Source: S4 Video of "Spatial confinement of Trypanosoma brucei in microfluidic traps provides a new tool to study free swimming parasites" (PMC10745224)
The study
The authors make PDMS-on-glass chips with arrays of traps of different shapes, load them with cultured procyclic (insect-stage) T. brucei, a parasite that swims with a single flagellum, and compare how parasites behave around each shape.

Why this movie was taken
It is one of a set filmed to compare trap designs (hydrodynamic, rails, V-shaped with short or long arms). Parasites were loaded by hand. Single-panel bright-field view, no fluorescent marker; the large V-shaped outline is the trap. Chips in this first comparison were 8 µm high. The strain is not given for this movie; probably the parental line 2913. The caption says long arms (78 µm, 44° angle), but the main text cites this video for short arms (54 µm, given as 60° or 66°), and the wide angle in the frames fits short arms better, so the design is unsure. The printed clock runs from 0 to 28 s over 8 frames, about 4 s apart. No scale bar; procyclic cells are about 20-25 µm long.

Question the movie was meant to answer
How do parasites move and position themselves relative to this trap over about half a minute?

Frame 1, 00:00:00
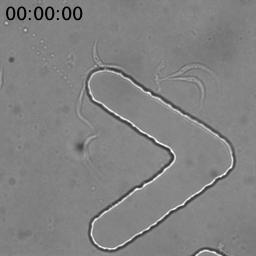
The system is a small group of procyclic *Trypanosoma brucei* in a thin fluid layer around a V-shaped PDMS trap. Each cell is a slender spindle stiffened by a microtubule corset under its membrane. From other work, its single flagellum leaves a pocket near the posterior end and runs attached along the body to the anterior tip. Waves travelling mainly from tip to base pull the cell forward, flagellum first, while reversed beats help it reorient. At 8 µm, the chamber is shallower than a cell is long, so cells should swim mostly in the plane but can still roll and bend. The experiment asks whether the V's pocket captures such swimmers or whether they slide along its walls and leave.

At time zero the pocket's apex is empty. Parasites lie instead around the tip of one arm, where a long curved profile follows the wall and others extend from it, probably overlapping cells. Another bent cell sits at the trap's mouth, and part of what is probably a further parasite shows at the edge of the field on the open side. Outside the same arm, two curved bodies converge on a small granular patch beside the wall and diverge at their other ends. They could be two cells stuck to that material or daughters late in division; in procyclics the last bridge links one daughter's posterior end to the other's side (PMC4159584), so a tip-to-tip junction is not the typical arrangement. The curved bodies fit active bending, but one frame cannot separate swimming from drift or adhesion.

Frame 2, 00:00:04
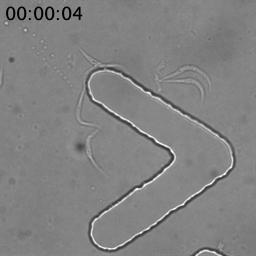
The parasites are spending these four seconds flexing and turning in place, with little net travel. From other work, cultured procyclics swam along their tracks at about 20 µm/s but gained only about 5 µm/s in net displacement because they keep reorienting (PMC9536576), so freely swimming cells would typically have moved about a body length in this interval, and a steady forward run several. Instead, the cell projecting from the arm tip swings its free end away from the pocket while its other end stays at the wall. The wall-following profile there holds its position as its far end bends inward across the mouth. Different cells bend in different directions, which argues for flagellar beating and against drift in a common flow.

The mouth cell is less curved and more sharply focused, so it probably rolled or shifted in depth. Outside the arm, the paired bodies keep their shared end fixed while the outer one curls inward. This fits separately beating flagella on joined daughters, but also two cells stuck to the material at that point. Adhesion probably limits several cells; the pocket's apex remains empty.

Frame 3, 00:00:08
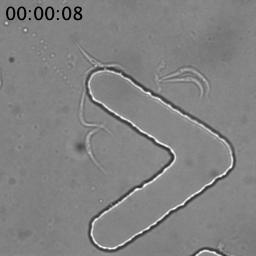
The parasites keep beating without leaving their places, so bending is still not becoming travel. The profile along the arm tip pushes its free end farther across the mouth, with a short stretch now turned toward the pocket, while its part at the wall stays put. That profile, traced around the tip, is about twice as long as the mouth cell, which supports overlapping parasites there; the part hanging toward the mouth is by itself about one cell long. The mouth cell arches again: its end nearest the profile changes shape while the opposite end barely moves, as if lightly held. It lies away from any wall, so any attachment is probably to the glass or ceiling. The two bodies now cross or touch, and contact could be deforming them.

The cell projecting outward from the arm tip straightens and reaches farther, still anchored at its base. Outside the arm, the paired bodies draw closer in parallel curves around the same fixed end, so both joined daughters and shared adhesion remain possible. The probable parasite at the field's edge has shifted slightly outward and is now mostly out of view, so its fate cannot be followed. No parasite has reached the apex.

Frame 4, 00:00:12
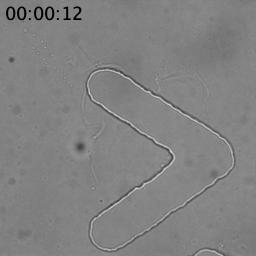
The parasites still hold their places 12 seconds in, which strengthens the case that they are tethered or lingering against surfaces and are not swimming through. The cells look much fainter, but the trap walls thin out too, so this is a focus change and not cell loss or a collective dive. The projecting cell keeps its base at the arm tip and nearly the same direction, and the wall-following profile still rounds the tip and runs down to the mouth.

Movement is clearest where that profile meets the mouth cell. The short stretch that pointed into the pocket is gone, and a curved segment now bends back toward the open side. It could be the profile's free end reversing its bend or the mouth cell's near end; the overlap hides which. The mouth cell's far end has also shifted slightly along the opening, so any hold on it is probably loose. The paired bodies keep their shared end, but their outlines are too faint to judge bending. The apex still holds no parasite.

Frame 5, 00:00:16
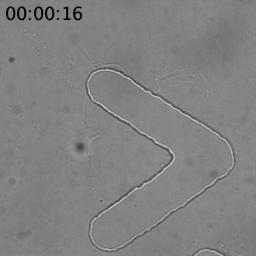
The parasites are still bending in place at 16 seconds, and the activity remains concentrated at the trap's mouth. The wall-following profile has lost its inward hook: its visible part now runs nearly straight past the arm tip toward the opening, so that free end has either straightened or left the focal plane. The curved segment beside it has swung to lie more across the mouth, angled slightly into the pocket, while its lower end stays nearly in place. With the profile no longer visibly reaching it, the segment is more likely the mouth cell's near end flexing, though the faint gap between them leaves this unsettled.

The projecting cell barely changes, so it is either held firmly or beating weakly. Outside the arm, the pair keeps its place and its shared end; the bodies show as broken bright and dark lines since focus changed, so a roll or a small bend cannot be told from focus. No parasite has entered the apex, and none of the cells around the trap has clearly swum away.

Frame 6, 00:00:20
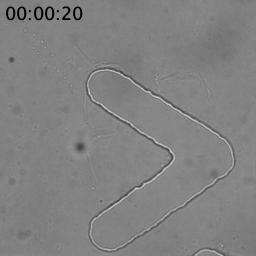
The mouth cell is still flexing, and its bend now reaches deeper into the pocket without the cell moving in as a whole. The segment angled inward at 16 seconds is longer and flatter, pointing toward the inner wall of the nearby arm, while the lower stretch swings back toward the opening and straightens. If these are two halves of one cell, it is sharply bent, with both ends moving around a middle that stays near the mouth. That fits a loose hold near its middle better than one at its far end, as I suggested earlier. The join is too faint to follow, and extra parallel lines above the inward stretch could be the cell's other edge or a second, overlapping parasite.

The profile at the arm tip and the projecting cell hardly change. Outside the arm, the paired bodies keep their shared end and shift only slightly. The apex stays empty, so reaching inward has not become capture.

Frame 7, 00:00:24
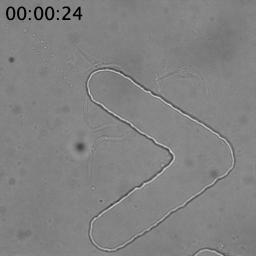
Two parasites now flex into the pocket side by side, while their outer parts stay at its mouth. The wall-following profile runs straight past the arm tip, then turns inward in a shallow wave. Below it, the mouth cell makes a nearly right-angled bend, and its inward half reaches roughly 2 µm farther into the pocket than at 20 seconds. That bend can now be followed into the lower stretch, supporting a single cell about 18 µm long, and the extra lines seen earlier were probably the neighbouring parasite. The corner itself has moved inward and the lower stretch has swung farther toward the opening, its visible tip shifting by about 2 µm, so neither end is firmly held. The stretch just below the corner moves least, which fits a loose contact near mid-body that the cell can bend around or slip past.

Such bending probably reflects flagellar beating against partial attachment, although a cell reorienting without adhesion could look similar. Outside the arm, the outer paired body appears to curl inward or leave focus, while the shared end stays fixed. The projecting cell is unchanged and the apex remains empty.

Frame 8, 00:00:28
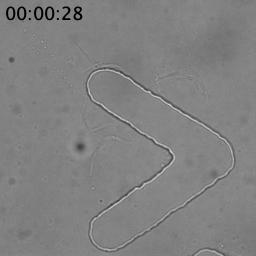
The mouth cell now lies a little deeper in the pocket, so its bending has brought a small advance, though not entry as a whole. Its sharp corner has relaxed into a broad arch, its midpoint has moved inward by roughly 3 to 4 µm since 20 seconds, and its inner end, nearly straight at 24 seconds, curves down toward the apex side. That end still stops about 12 µm short of the apex. The length on the inward side has grown while the lower stretch looks shorter and tilts, as if the cell were slipping past a loose contact; part of its lower tip may instead have left focus. The neighbour's shallow wave smooths into a single curve without a clear advance. From other work, procyclic flagella beat about ten times per second (PMC9536576), so images four seconds apart sample changing postures and cannot resolve individual waves or their direction.

Outside the arm, the pair keeps its shared end while the outer parts change curvature; the projecting cell stays put. Over 28 seconds, these parasites remained at the arm tip, mouth and outer side, and none reached the apex. Active bending with so little travel probably reflects adhesion or surface contact, so their persistence here is not evidence that the V captured them.

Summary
Procyclic *T. brucei* swim by beating one flagellum attached along a flexible, microtubule-supported body. From other work, tip-to-base waves pull the cell flagellum first and reverse beats reorient it; cultured procyclics gain about 5 µm/s in net displacement (PMC9536576). Here that activity appeared as bending with little net travel.

At 0 s, parasites lay around one arm tip, at the mouth and outside the same arm. By 8 s, the projecting cell had swung away from the pocket about a fixed base, the wall-following profile had bent across the mouth, and the paired outer bodies had drawn together around their shared end. A focus change at 12 s made the cells fainter. From 16 to 24 s, the mouth cell's inner half bent progressively into the pocket, and a neighbour reached in beside it. By 28 s the mouth cell had relaxed into a broad arch and its midpoint had crept inward by roughly 3 to 4 µm. The projecting cell's base and the pair's shared end stayed fixed throughout, which probably reflects adhesion or surface contact, and no parasite was seen at the apex.

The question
The movie answers this partly. The parasites stay at one arm tip, the mouth and the outer side of that arm, mostly flexing around places that hold nearly still. The 0 and 8 s frames show this best: free ends swing while bases stay put. The 20, 24 and 28 s frames show one cell working a fraction of its length into the pocket, its inner end still about 12 µm from the apex. No clear swim-in, capture or escape was seen around the trap; a probable parasite at the field's edge moved mostly out of view by 8 s. Without arrivals the movie cannot show whether the V guides or retains swimmers. The trap matches the companion short-arm recording in shape, opens at about 63°, and has arms about two-thirds as long as those in a long-arm recording, so it is very probably the short-arm design (distances here assume 54 µm arms). In that companion recording a parasite stays along the inner wall with one end near the apex, so the empty apex here is not a fixed property of the shape. Four-second sampling, weak focus after 8 s and no trap-free control limit any comparison between designs.

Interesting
1. The outer pair shares one end throughout, at a granular patch beside the wall, while the other ends change curvature (0–8 s clearest). Two cells stuck to that material are the simpler reading: a companion recording shows two parasites similarly meeting at a granular patch for 28 s, and late procyclic daughters are typically joined posterior end to side (PMC4159584). Confidence in division is low. DNA and flagellar labelling, with filming until separation, would distinguish these.

2. The projecting cell swings early, then keeps nearly the same direction from 8 to 28 s while the mouth cell keeps changing shape. It may have become more firmly attached or be beating weakly. Confidence in reduced swinging is moderate, and in its cause low. Fast imaging with a flagellar marker, on coated and uncoated surfaces, would test this.

3. The mouth cell and its neighbour both reach into the pocket at 24–28 s, and the mouth cell creeps inward as they do. Contact or shared fluid motion might couple their bending, but chance is equally plausible, so confidence is low. High-speed tracking of beat phase in pairs at different separations, compared with isolated tethered cells, would test it.

